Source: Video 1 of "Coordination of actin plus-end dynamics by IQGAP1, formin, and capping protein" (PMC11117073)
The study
The authors use purified proteins and TIRF microscopy, plus mouse NIH-3T3 fibroblasts, to study how the scaffolding protein IQGAP1 acts on actin filaments, alone and together with other filament-end-binding proteins.

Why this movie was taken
It is the first test of purified full-length human IQGAP1 on actin assembly. There are no cells. Every reaction contains 1 µM rabbit muscle actin monomers, 20% labelled with Oregon Green; only actin is visible (shown dark on a light background) and IQGAP1 is unlabelled. Filaments are loosely anchored to the coverslip by biotin-streptavidin. Six panels side by side, left to right: 0 (actin alone control), 25, 50, 75, 100 and 125 nM IQGAP1. The printed clock runs from 35 s to 775 s over 50 frames, about 15 s per frame; playback is 10 frames per second. Scale bar 20 µm.

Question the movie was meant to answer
Does IQGAP1 affect the assembly, number or arrangement of actin filaments over time, and does this depend on its concentration?

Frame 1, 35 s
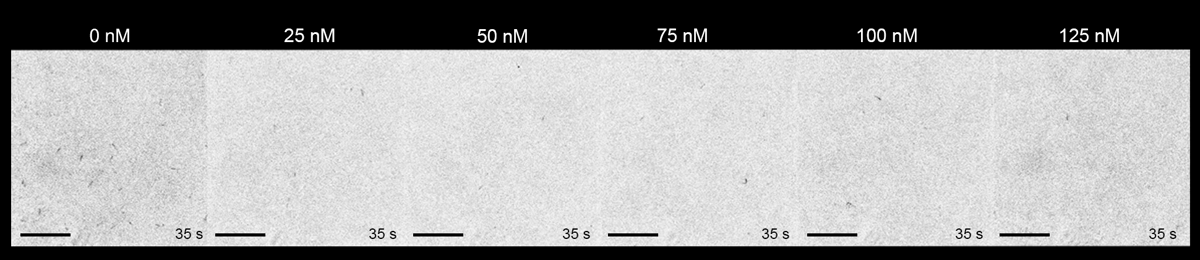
Six test-tube reactions are just starting to turn actin monomers into filaments. At 1 µM, actin is well above the roughly 0.1 µM needed for growth at the barbed (plus) end, but pure monomers start slowly because dimers and trimers fall apart before a stable nucleus forms. Once nucleated, a filament elongates mainly at its barbed end, in other work by about 10 subunits per second at this concentration, or 1.5 to 2 µm per minute. IQGAP1 is a large, usually dimeric scaffold. Earlier studies found that its N-terminal calponin-homology domain binds and bundles filament sides, while C-terminal regions can slow or cap barbed ends. Raising its dose therefore tests whether it changes how many filaments form, how fast they lengthen, or how they are arranged.

At 35 s every reaction is still dominated by monomers, which TIRF shows only as diffuse background. The actin-alone control already holds a dozen or more short filaments, a few micrometres long at most, as expected after so little growth. Each IQGAP1 reaction shows only a few, such as the single short one in the 125 nM close-up. This could mean early suppression of assembly, but slight differences in start time or surface capture could also explain it, and no dose dependence is evident yet.

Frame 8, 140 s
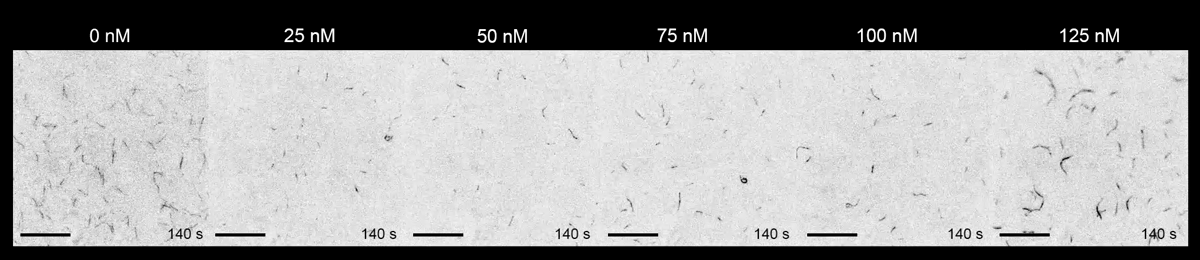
Assembly has moved from nucleation into steady elongation, and IQGAP1 is now affecting both how many filaments appear and how they are arranged. The actin-alone reaction keeps gaining thin filaments, most now 2 to 4 µm long. At 140 s about 40 are distinguishable there, against 10 to 20 in each reaction from 25 to 100 nM. That makes a brief difference in start time less likely and favours suppressed nucleation, although weaker surface capture is still possible.

The 125 nM reaction breaks this trend. Nearly empty at first, it gains filaments from about 65 s, and by 95 s some are darker and thicker than control filaments, later extending into arcs about 10 µm long. Extra actin signal per length suggests filaments lying side by side, probably crosslinked by IQGAP1 dimers. Tiny rings 2 to 3 µm across at 25, 75 and 100 nM hint at bending as well. The 75 nM ring closes from a hook and darkens in place, while the 100 nM ring stays closed as its free tail lengthens. In other work, an N-terminal IQGAP1 fragment anchored to lipid membranes bends filaments to a radius of about 1 µm (PMC8315802). The dose response is therefore not simply graded so far.

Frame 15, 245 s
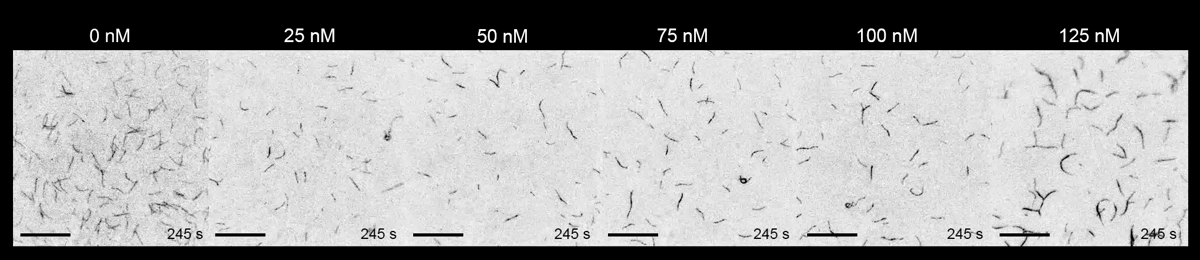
The actin-alone reaction is still both nucleating and elongating: new filaments keep appearing, older ones reach roughly 5 to 8 µm, and they now cross into loose clusters. Many shift shape between time points, as thin, loosely tethered filaments do under thermal motion, so these contacts are probably overlaps, not crosslinks.

The IQGAP1 reactions also gain filaments, but at 25 to 100 nM they show only about a third of the control's total filament length. Isolated filaments there nevertheless lengthen at roughly 1.3 to 1.5 µm per minute, close to the rate known for free barbed ends, so most ends are not capped for long. Fewer productive nuclei therefore explain the sparseness better than arrested growth, though weaker capture remains possible.

The 75 and 100 nM filaments now look darker than those at 25 nM, so signal per filament rises with dose even though total length jumps only at 125 nM. There, the thick arcs darken and largely keep their curvature, strands meet in Y- and T-shaped junctions between 215 and 245 s, and a bundle about 8 µm long appears within one time step near 230 s. That fits crosslinked, stiffer bundles and capture from solution. The small rings at 25, 75 and 100 nM persist, suggesting that bent filaments can be stabilised.

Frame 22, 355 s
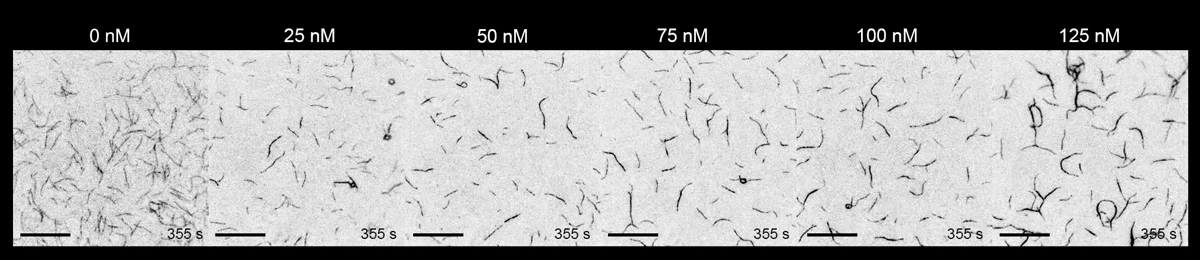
At 125 nM, IQGAP1 is now joining neighbouring filaments and bundles into connected networks. A curved bundle about 9 µm long lands beside another by 260 s and the two close into an elongated loop by 275 s. Two facing arcs elsewhere also meet and become a larger ring. An arch and a bent filament join by about 325 s, again as a dark piece appears between them. These junctions mostly hold, unlike the shifting overlaps in the control, which supports crosslinking.

A tangled knot several micrometres wide, with a thick stem, joins this network between 325 and 340 s. Barbed-end growth would add only about 0.5 µm in that time, so the knot was probably assembled in solution and then captured. Small rings also appear abruptly at 25 nM, and one gains a tail about 7 µm long within 15 s, again suggesting capture. At 50 nM a ring replaces a short straight filament between 290 and 310 s; it either landed there or curled from a bundle mostly out of TIRF range.

The control remains densest, with thin, paler filaments. Filaments at 25 to 100 nM keep lengthening but stay sparser. Suppressed nucleation still fits, but surface counts evidently miss some actin in solution.

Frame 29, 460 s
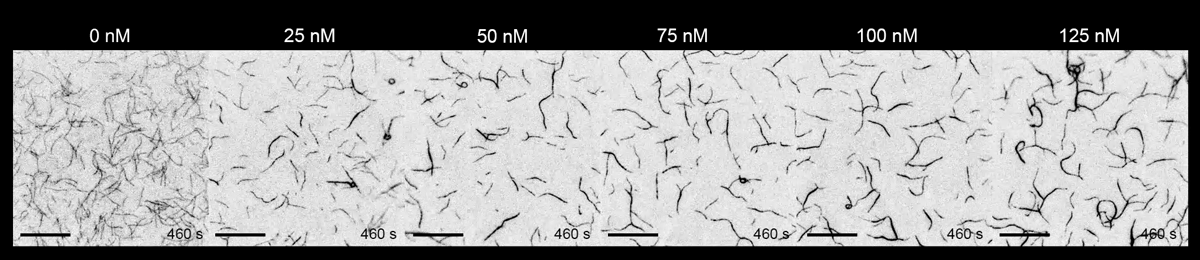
IQGAP1 reactions at 25 to 100 nM now also join filaments, so 125 nM looks like the earliest and strongest case, not a separate behaviour. Their filaments grow longer, darker and more numerous. At 50 nM a dark segment about 7 µm long lands above another filament between 385 and 400 s. The gap between them closes by about 430 s, giving one winding strand over 20 µm long. Capture supplied that segment and growth may have closed the gap, with the join probably held by IQGAP1. A second dark bundle at 50 nM appears in the same step, too fast for growth. At 25 nM, pieces 6 to 7 µm long arrive by 415 and 445 s, the first parts of a larger branched cluster.

At 125 nM the large knot and lower ring persist, and a new curled bundle about 8 µm long appears by 460 s. Not every contact is firm: the elongated loop parts by 415 s, touches again, and is open once more at 460 s, while one arc straightens its lower arm by about 400 s. Such junctions can evidently come apart and re-form.

The control stays densest, with thin, shifting filaments. One star-shaped cluster keeps its centre while its arms move, probably because of shared anchors, so persistence alone does not prove crosslinking.

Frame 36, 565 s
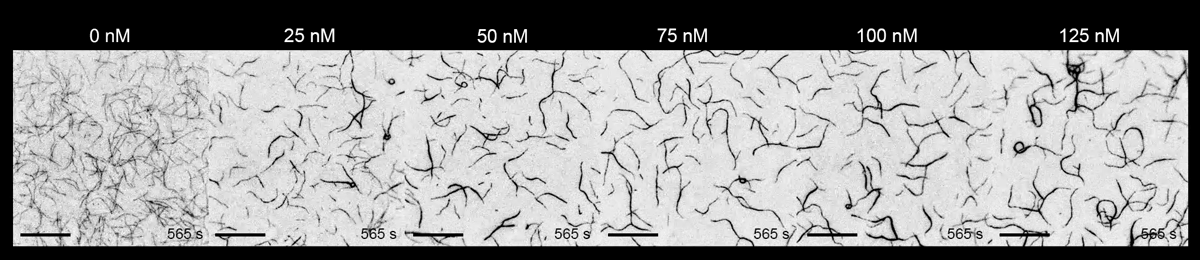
IQGAP1 reactions are building their networks in two ways: pre-formed bundles are captured from solution, while filaments already at the surface keep growing. At 50 nM, a branched, dark bundle about 15 µm across appears between 475 and 490 s and then stays. Barbed-end growth would add only about 0.5 µm in that time. A piece about 7 µm long also arrives abruptly at 100 nM by 475 s. At 25 nM another, by 505 s, bridges two earlier bundles and so extends a growing branched cluster.

Meanwhile, the long arm of the cross-shaped 50 nM bundle lengthens by about 2 µm over the interval, roughly 1 µm per minute, and thin strands fan out from its crossing. At least some bundled ends therefore remain free to grow. Its side arm instead nearly meets a neighbouring filament, so joining lengthens bundles too.

At 125 nM, the free tail of a hook swings onto a neighbouring strand and leaves a closed ring by 505 s, which holds. Curling can therefore also finish after attachment, probably when thermal bending brings the ends together and IQGAP1 crosslinks them. The elongated loop nearby keeps opening and closing.

The control's thin filaments keep moving, and one dense cluster loosens, as expected for uncrosslinked overlaps.

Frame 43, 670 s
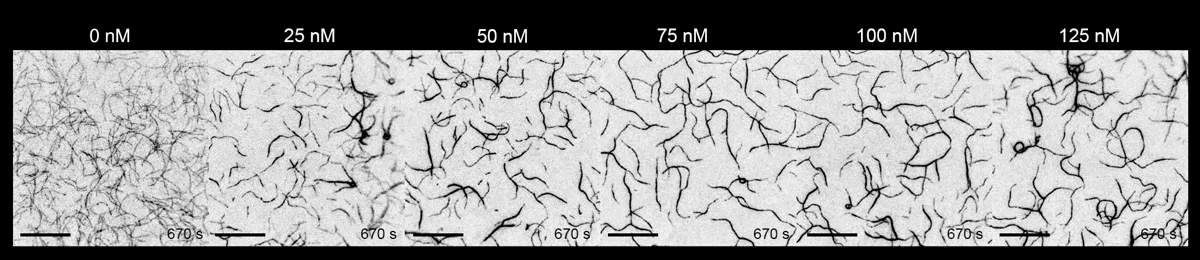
IQGAP1 reactions are now linking small networks into larger ones, and some junctions are becoming hubs. The change is greatest at 75 nM, where the largest connected structure grows from about an eighth to nearly half of the visible strand length. At 580 s two strands about 9 and 12 µm long appear there in one step, and growing ends then bridge remaining gaps. At 100 nM a bundle about 9 µm long lands beside an existing strand by 655 s, leaving a narrow gap between them, and a wide mesh closes by 670 s.

At 25 nM, the free end of the large branched bundle thickens by 580 s and becomes a dense node with radiating arms by 595 to 610 s, which then stays. The node and arms span roughly 10 µm, far beyond growth in that time, so a pre-bundled cluster was probably captured from solution. Nearby, the ring persists while its blurred tails move, probably because they extend above the thin TIRF layer.

At 50 nM, two neighbouring strands form a small enclosed gap, then darken and extend together, consistent with partial zippering by IQGAP1 crosslinks. The 125 nM knot and rings persist, and its elongated loop stays closed from 640 s. The control remains dense, thin and shifting.

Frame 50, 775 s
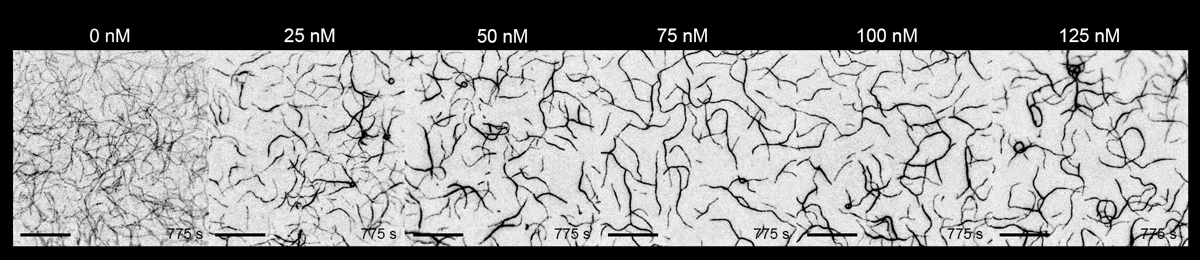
IQGAP1 networks are still growing by capture and linkage as the movie ends. At 25 nM, a thick curved bundle appears by 730 s beside a small tangle. By 745 s the two form one connected structure roughly 10 µm long, which then stays. Growth is too slow for this, so a pre-bundled cluster probably landed first at a few points and then settled flat. Nearby, blurred bundles sharpen, suggesting that they too are settling into the TIRF layer, and a thin strand from the V-shaped node now reaches a neighbouring junction.

Elsewhere, existing bundles and the 125 nM knot and rings mostly persist, while the control's filaments stay thin, dense and shifting. At 75 nM one network now holds about three quarters of the visible strand length, whereas 25 nM remains in many separate pieces.

Overall, every IQGAP1 dose gives fewer, thicker, more connected structures than actin alone. The effect is intermediate at 25 nM, stronger at 50 nM and levels off from about 75 nM. Suppressed nucleation fits the early sparseness, particularly as isolated filaments elongated well. Bundling also lowers later counts, and the images do not show how much of the late difference each process causes.

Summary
Purified actin nucleates slowly and then elongates mainly at barbed ends, and IQGAP1 changes both how many filaments reach the surface and how they associate. At 35 s all six reactions are nearly empty, although actin alone already has the most short filaments. By 245 s the control is crowded with thin, pale filaments. The 25 to 100 nM reactions hold about a third of its filament length, while 125 nM already has thick, curved structures that probably contain several crosslinked filaments. By 460 s filaments at the lower doses have lengthened, darkened and begun to join, and small rings are present at every IQGAP1 dose. Between 460 and 565 s a large branched bundle arrives at 50 nM within one time step, so it was probably captured from solution, another cluster is built up piece by piece at 25 nM, and a hook at 125 nM closes into a ring. From 565 s small networks merge, most strikingly at 75 nM. By 775 s all IQGAP1 reactions contain connected, persistent structures, whereas control filaments remain dense, thin and mobile.

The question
This movie answers the question largely for number and arrangement. Separate structures at 775 s number about 120 without IQGAP1, 60 at 25 nM, 35 at 50 nM and 20 to 25 at higher doses, while signal per strand roughly doubles from 0 to 75 nM. Dose dependence is therefore graded at first, then levels off at about 75 nM. The exception is 125 nM, which gains filaments and bundles earlier than the other IQGAP1 doses. Each dose is one field. Suppressed nucleation best explains the early sparseness: isolated IQGAP1 filaments lengthen at about 1.3 to 1.5 µm per minute between 140 and 245 s, near the rate known for free ends. Altered capture and, later, bundling could also lower counts. Brief pauses are not excluded at 15 s per frame. In another movie of this study, one filament almost stops growing for about 20 s with labelled IQGAP1 at its plus end, then resumes.

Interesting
1. Rings form at all IQGAP1 doses, with none evident in the control. At 100 nM a ring is present almost from the start and its tail grows while the ring stays closed. IQGAP1 may stabilise bent filaments, as a membrane-anchored N-terminal fragment does (PMC8315802). I am fairly sure of the association, but not whether bending is active or thermal. Tests: label IQGAP1, measure ring size and frequency, and use a mutant lacking the calponin-homology domain.

2. Large bundles appear abruptly, several times at each IQGAP1 dose and never clearly in the control, so much assembly probably happens in solution, unseen by TIRF. I am fairly confident. Tests: image above the surface by confocal microscopy, vary tether density, and compare bulk pyrene-actin assembly with low-speed pelleting of bundles.

3. Only 25 nM IQGAP1 strongly thins the early filament population, although it is outnumbered 40 to 1 by actin. Simple one-to-one monomer sequestration would remove too little actin to explain this, so IQGAP1 may act on rare nuclei or ends. Bundling and thinning may be separable: in another movie of this study at 75 nM, full-length IQGAP1 again thins the field, while the BAD mutant forms thick bundles without thinning it. I am tentative, because capture could differ. Tests: lower doses, replicate fields, and preformed filament seeds to separate nucleation from elongation.

